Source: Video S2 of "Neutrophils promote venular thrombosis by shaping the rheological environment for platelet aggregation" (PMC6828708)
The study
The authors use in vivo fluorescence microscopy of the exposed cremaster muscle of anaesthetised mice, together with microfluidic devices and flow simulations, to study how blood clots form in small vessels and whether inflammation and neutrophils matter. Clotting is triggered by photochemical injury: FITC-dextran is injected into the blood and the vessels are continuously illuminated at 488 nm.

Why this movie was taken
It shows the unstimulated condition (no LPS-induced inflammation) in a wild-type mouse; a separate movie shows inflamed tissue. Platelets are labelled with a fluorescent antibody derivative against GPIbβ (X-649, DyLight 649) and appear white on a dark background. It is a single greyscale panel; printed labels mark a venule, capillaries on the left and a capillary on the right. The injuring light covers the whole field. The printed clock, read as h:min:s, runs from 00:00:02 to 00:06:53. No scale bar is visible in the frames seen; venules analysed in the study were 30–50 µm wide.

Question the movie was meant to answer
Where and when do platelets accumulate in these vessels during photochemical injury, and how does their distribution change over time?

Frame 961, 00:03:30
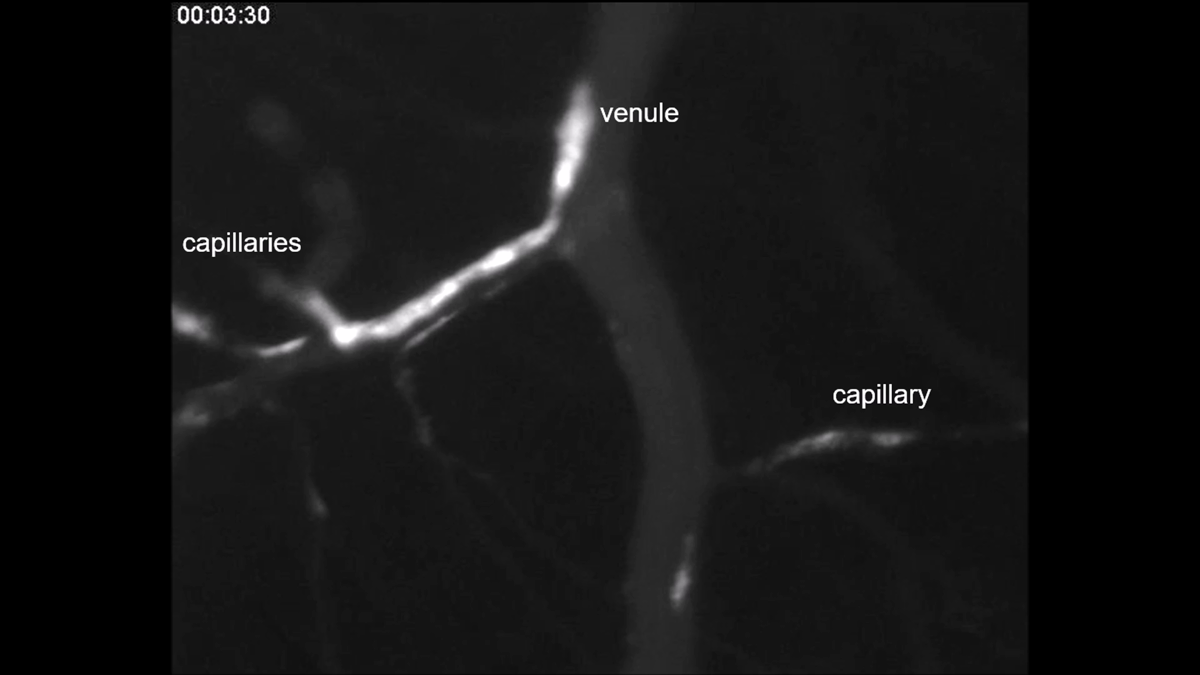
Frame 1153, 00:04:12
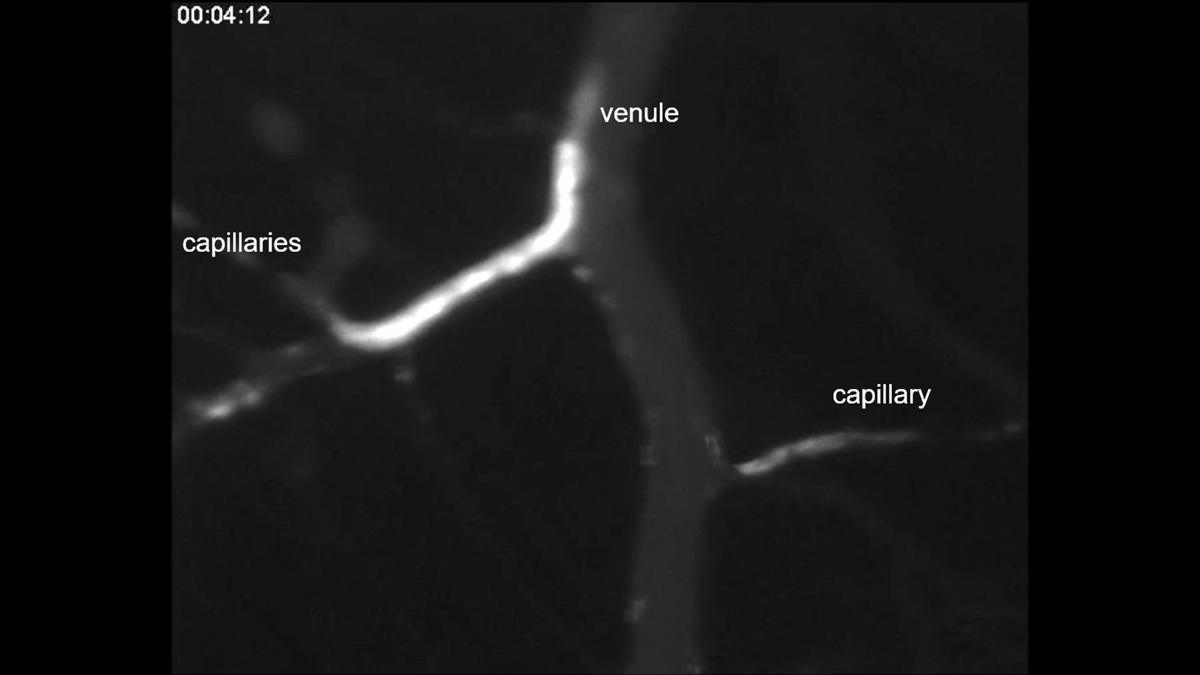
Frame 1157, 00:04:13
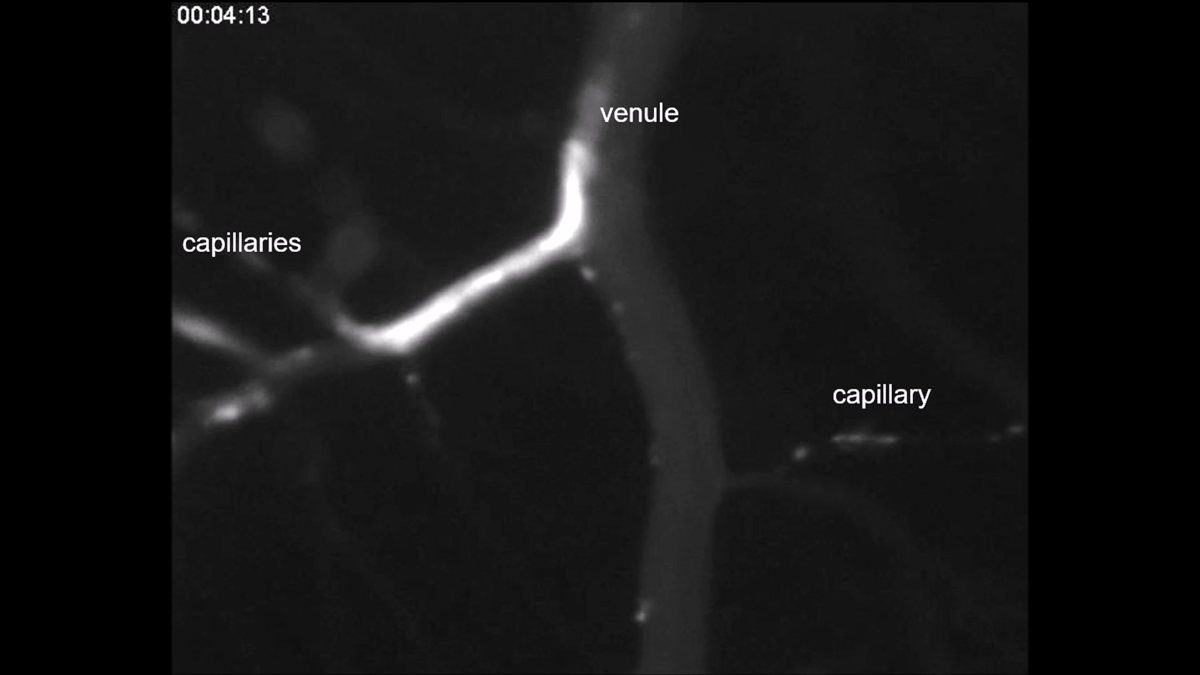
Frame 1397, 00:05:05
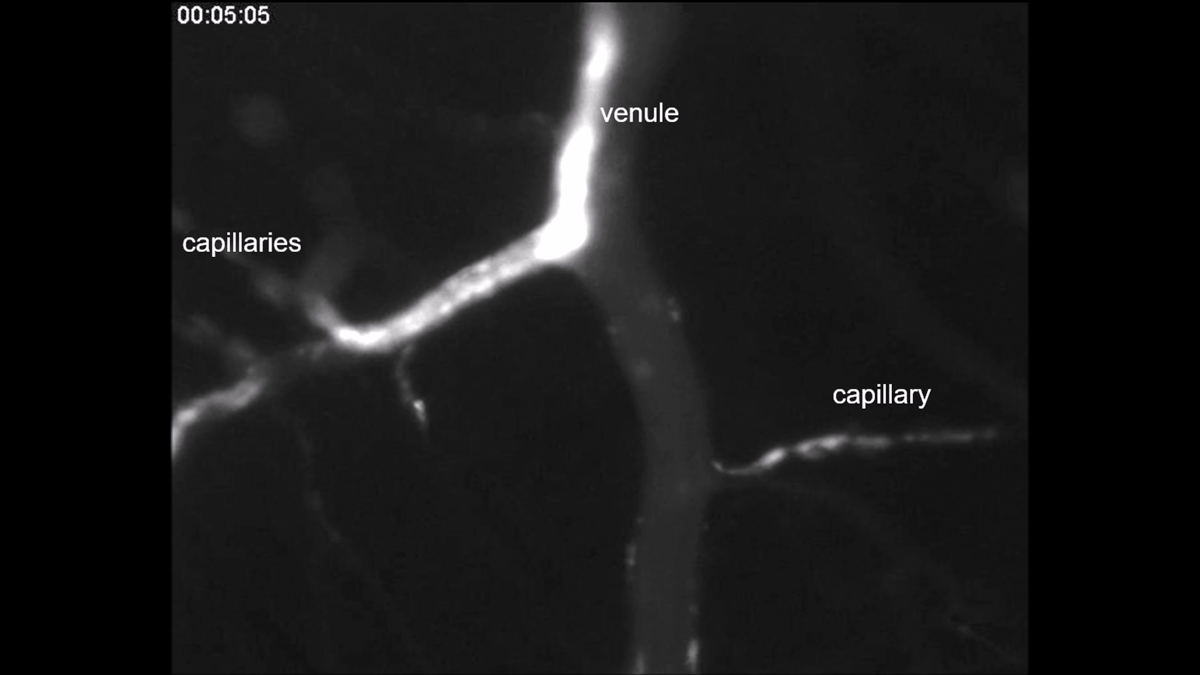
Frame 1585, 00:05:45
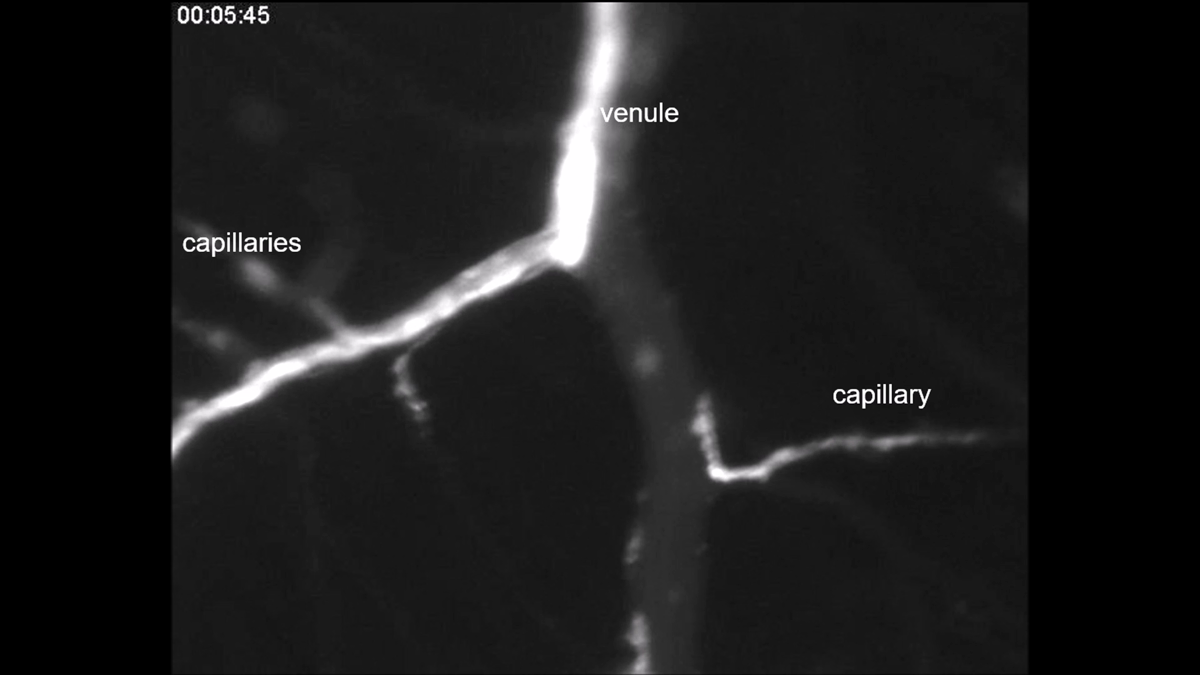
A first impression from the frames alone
Over repeated shedding cycles, the failure point of the right platelet cord moves from root to tip, and visible shedding then stops. Seen: the cord is lost at its root at about 3:17. A dense segment is lost at the mouth at about 3:42, and most of the rebuilt cord goes at 4:13. Later cycles lose only the venular part (by 5:00 and 5:19), then only the distal clump (6:01). After that the stub thickens to 6:53 with no visible loss. The order suggests that the anchorage strengthens faster than the outermost platelet contacts, so the weakest link moves outward. Inference: later integrin bonding, fibrin at the root, or falling drag as capillary outflow slows could each do this. The background does not mention a directional shift in failure site. Caveats: small tip losses also occurred at 2:39 and 2:47 before the first root failure, and this is one vessel with few cycles.

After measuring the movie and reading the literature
Clot strand sheds whole, then only tips
In one small vessel of one mouse, a strand of clotting platelets was first cleared back into the capillary, and later lost only its outer end before shedding stopped; most lost clumps could be seen sliding downstream first, and the cause was not tested.

No test here identifies why the break site changed: flow, bonds and fibrin were not measured, there is one cord in one mouse, and no other movie was a fair test.

When light injures these vessels, platelets collect in capillaries and trail into the venule. A kymograph along the right capillary, its mouth and the venule wall confirms the losses the first reader saw. Of six main losses from 3:17, the first three emptied the mouth (89, 95 and 94% of signal) and the last three took venular material only: a faint strand at 4:59, a clump at 5:20 (45%) and a distal clump at 6:01. None was clear afterwards (frames).

Is this a true shift from root to tip? The evidence is mixed. Against random breaks along the existing cord, automatic lists at two low thresholds give p=0.003-0.02, but the highest threshold gives p=0.23. My hand list gives p=0.066, and adding two early tip losses at 2:40 and 2:44 removes the trend. At 3:42 and 4:13 the clump had only reached the mouth, so root and tip were the same place.

The lost clumps were often moving. In four of six losses the clump's centre slid downstream beforehand. The first big loss and the 4:59 strand did not clearly do so.

Falling drag does not explain the shift well. Platelet texture moved as fast or faster at 299-320 s, once losses were venular only, than before, and the venule below the mouth was narrowed by clot only after 361 s. Drag may explain the final stop: texture slows after 6:01 near the mouth and in the venule, though not clearly further up the capillary, and the paper's mean cessation time is roughly 380 s.

Two explanations remain for the shift. The capillary fills into a column, so that a departing clump leaves material behind; or the mouth becomes better anchored. I favour filling, modestly. Heparin left occlusion times unchanged, and a GPIIb/IIIa inhibitor did so visibly in inflamed venules, but neither experiment measured shedding.

The left cord also cleared early clumps and then lost only tips, yet its tip grew outward throughout. Left and right losses never coincided within 3 s (0 of 7).

The paper reports growth from capillary to venule, and its figure of this field ends at 180 s. The nearest opened paper on break site predicts the opposite, whole detachment of denser clots, by modelling. What is left as new is a sequence in one cord.

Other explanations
1. The mouth becomes anchored faster than the tip contacts (first reader; about 28%). For: the mouth emptied 3 of 3 times to 4:13 and kept material at the last 2 dense-clump losses (5:20, 6:01), while texture speed was not lower (next item). Against: early tip losses; sliding rather than hinging; mouth equals tip in 2 of 3 early losses. Bond strength untested.
2. Falling drag (about 12% as cause of the shift; likelier for the final stop). Against the shift: texture speed was as high or higher at 299-320 s (capillary 4.5, venular 8.3 px/s) than at 253-299 s (2.4 and 4.0) and similar to 195-253 s (capillary 5.5), so the change in break site came before the slowing. Venule narrowing was also late: below the mouth bright clot went from 0 to about 40 px only between 361 and 380 s.
3. Chance order with growing length (about 13%). For: hand list p=0.066; no trend with early tip losses; p=0.23 at the highest threshold. Against: p=0.003-0.02 at thresholds 200 and 300.
4. Fibrin or integrin at the root: counted in 1. Heparin did not change cessation time (Fig 1E); GR144053 (GPIIb/IIIa inhibitor) did not visibly do so in inflamed venules (Fig 5A). Both measure occlusion, not shedding, so neither decides.
5. Artefact (<2%): losses are visible in unregistered crops.
Field-wide flow surge: 0 of 7 right losses fell within 3 s of a left loss (nearest 6 s), so not supported.

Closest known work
PMC3681659 (opened at passages; nearest for break site): laser-injury thrombi and a model; a denser fibrin network raises internal cohesion, so a clot that embolises is more likely to detach whole. Same question; opposite direction, and modelled rather than observed.
PMC8745592 (opened at passages): Syk, ADP and TxA2 signalling keep preformed aggregates stable under flow; in vitro, no break site.
PMC2853564 (opened at passages): P2Y12 block raises embolisation on plaque; counts emboli, not break site.
PMC6828708 (source; opened): growth from capillary to venule, no shedding found.
PMC10771506 (not opened; search abstract only): clot-flow forces and embolisation.
Eight searches; older closed-journal work on venular thromboembolism is not covered. Left as new: only the order of break sites in one capillary-fed cord, and its sliding.

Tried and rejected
- First registration call failed; redone.
- Automatic correlations in a check (rho 0.73 and 0.87) ignore cord growth and were replaced by tests against a random-break null.
- My first explanation, that falling drag accounts for the shift, was withdrawn: the site changed before texture slowed and before the venule narrowed. It remains possible for the final stop.
- 'No fixed root' narrowed to sliding in 4 of 6 losses.
- By-eye statement that clots filled most of the venule: measured bright clot at the end is about 38 of 94 px of bright-plus-vessel width below the mouth and 36 of 96 at the stub. The widths include glow, and above the junction the printed label contaminates the profile.
- Left cord: rho 1.0 over 10 selected losses, but its tip grows.
- Lumen flicker as a flow proxy: uninformative.
- S6 timing too coarse.

